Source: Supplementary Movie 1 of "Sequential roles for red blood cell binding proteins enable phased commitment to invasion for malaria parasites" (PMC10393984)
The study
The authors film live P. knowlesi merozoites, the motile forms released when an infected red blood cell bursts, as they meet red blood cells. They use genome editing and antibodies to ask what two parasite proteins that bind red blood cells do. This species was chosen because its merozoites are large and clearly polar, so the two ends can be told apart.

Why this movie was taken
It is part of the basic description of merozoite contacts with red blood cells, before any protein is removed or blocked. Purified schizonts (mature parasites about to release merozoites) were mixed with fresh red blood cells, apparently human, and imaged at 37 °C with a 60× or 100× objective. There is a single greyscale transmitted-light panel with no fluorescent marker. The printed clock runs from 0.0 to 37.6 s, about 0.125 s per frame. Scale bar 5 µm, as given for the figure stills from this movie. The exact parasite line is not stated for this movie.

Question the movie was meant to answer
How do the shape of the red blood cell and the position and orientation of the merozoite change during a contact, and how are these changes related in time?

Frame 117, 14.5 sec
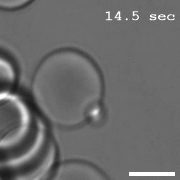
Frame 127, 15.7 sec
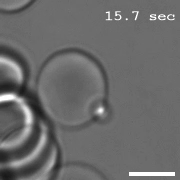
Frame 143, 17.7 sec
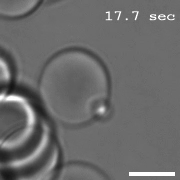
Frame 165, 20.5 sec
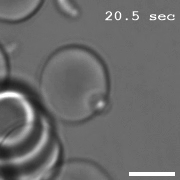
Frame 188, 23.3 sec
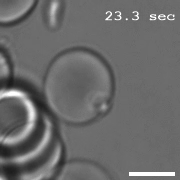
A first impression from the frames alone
The compact pose matches an end-on free body, so entry may run largely along the optical axis. From about 11 s the attached merozoite is a compact bright core inside a dark ring. The free body shows almost the same pattern, including a dark ring of roughly 1 µm or more, when it appears end-on (27.8-28.1 s and 36.5-37.6 s). A rod pointing radially into the rim within the image plane should still look like a rod. Inference: the parasite's long axis is steeply oblique or vertical, and much of the contour read in the notes as a body projecting over 1 µm outside the host may be an optical ring. If so, withdrawal of the contour and the slow inward speed are projections that could understate or misstate true depth, and the silent dwell could hide axial movement. This weakens the strongest evidence for invasion without contradicting it, since loss of the ring still has to be explained.

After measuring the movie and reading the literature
Parasite probably tips towards or away from camera
In this one filmed entry the malaria parasite probably tips steeply towards or away from the camera as it starts to enter the red cell, so much of the dark outline around it can be explained as an optical ring and the flat picture may not give its true depth.

What is missing comes first: movie 1 has no z-stack and no apical marker, so the parasite's axis is inferred, and from a single event.

A malaria merozoite must turn its apical tip onto the red cell before entering. The source paper describes this turn here as a pivot until perpendicular to the membrane, drawn with an arrow in the image plane. The first reader asked whether the parasite instead points along the line of sight.

The resemblance to the free body is partial. Until about 17 s the attached parasite's outer ring is darkest about 1.1 µm from the core and ends near 1.5 µm; the free body end-on gives 1.1-1.4 and 1.5-1.7 µm. A contour of this size therefore needs no object standing outside the cell. But the attached core is about one third narrower, and the flat free body has a similar side-band, so the ring alone does not reveal orientation.

The better evidence is how the compact pose arises. Over 10.1-11.3 s the parasite shortens from 2.6 to under 1 µm and brightens until the image clips, while its axis stays nearly at right angles to the host radius. The free body also brightens as it shortens (r = -0.86). Blur does the opposite: it dims a rod without shortening it.

Other events give comparisons. In movie 3 an in-plane entry shows a radial rod, within 6 degrees of the radius and centred beyond the rim. In movie 2 a parasite on the face of a red cell shortens and brightens into the same ringed dot. Movie 9 shows it too, inside the rim. Thus 3 of 4 measured events, including movie 1, become compact straight after the pivot; one does not. Movie 9's apical marker dims at that stage, but the focus also changed, so this is weak support.

I put a steep tilt in movie 1 at about 80%. It is probably not exactly vertical: the core moves inward and a pale arc grows inside the host beyond what the free body's ring gives. The main rival is a radial parasite already half inside.

The consequence is modest. In-plane movement in this movie should not be read as depth or speed of entry. Invasion itself is not put in doubt: the ring withdraws and the core fades. The figures and supplementary plots viewed give times and counts, not depths, so those conclusions are unaffected. Light-sheet imaging of P. falciparum already avoids the problem. A fast z-stack with an apical marker would settle it.

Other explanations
1. Radial, in-plane parasite already half inside by 11.7 s, leaving a short visible stub (about 12%). For: movie 3's core becomes equally compact (0.7-0.8 µm) late in entry (frames 70-82). Against: movie 1 shortens during the pivot, with no radial-rod stage and no outward offset; movie 3 keeps its rod for about 10 s of printed clock.
2. Defocus alone rounds a flat body (about 5%). For: focus is uncontrolled and true optical defocus was not tested. Against: among 56 long free-body frames, wider (blurrier) means dimmer (r = -0.69; peak 88 to 76) and aspect stays at or above 1.8; added Gaussian blur dims the attached rod without shortening it (1.8-2.4 µm rods stay 1.7-2.4 µm). The attached body brightened to clipping instead.
3. Ring is parasite or wrapped host membrane outside the cell (about 3% as main cause). Against: an isolated body has a ring of the same size. A host contribution inside the rim is likely (the pale arc).
4. No invasion (very unlikely). Against: ring withdrawal, core fading, an internal pale body and later host deformation. The tilt limits depth and speed estimates; it does not itself weaken the case for entry.

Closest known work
PMC10393984 (source, opened): same event, reports the pivot to perpendicular to the membrane; does not give its direction relative to the camera. Nearest outside paper: PMC8206130 (opened by search terms), lattice light-sheet 4D imaging of P. falciparum entry viewable from any direction, so free of this projection limit; different species, and no transmitted-light ring analysis in the passages read. PMC7269671 (opened by search terms): simulations define a 3D alignment angle between parasite axis and membrane normal. PMC6033891 (opened by search terms): fixed P. knowlesi entry by 3D-SIM. PMC11170804 (abstract only): in-line holography gives 3D orientation of cells, the general optical principle. Left as new: only the reading that movie 1's pivot is mostly out of plane, with shortening plus brightening as its sign. The search covered open papers by title and abstract.

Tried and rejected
Ring size as proof of orientation: rejected, a flat free body has a similar side-band. Movie 9's vanishing apical spot as proof of tilt: downgraded, focus changed at the same time. Movie 1 tracking after about frame 210, movie 3 rows 38 and 86-94, movie 9 rows 315-323 of a check: discarded, the detector sat on other features. Movie 9 integrated green: not used, neighbours enter the mask. Movie 9 frames are held on screen, so its rows are not independent time points. Movie 2 frames 8-9: core selection during deformation is unsure, so only frames 10-28 are used, and the movie ends before entry is seen. Exact tilt angle: not claimed. Movie 10: not readable. Movie 5: by eye only.

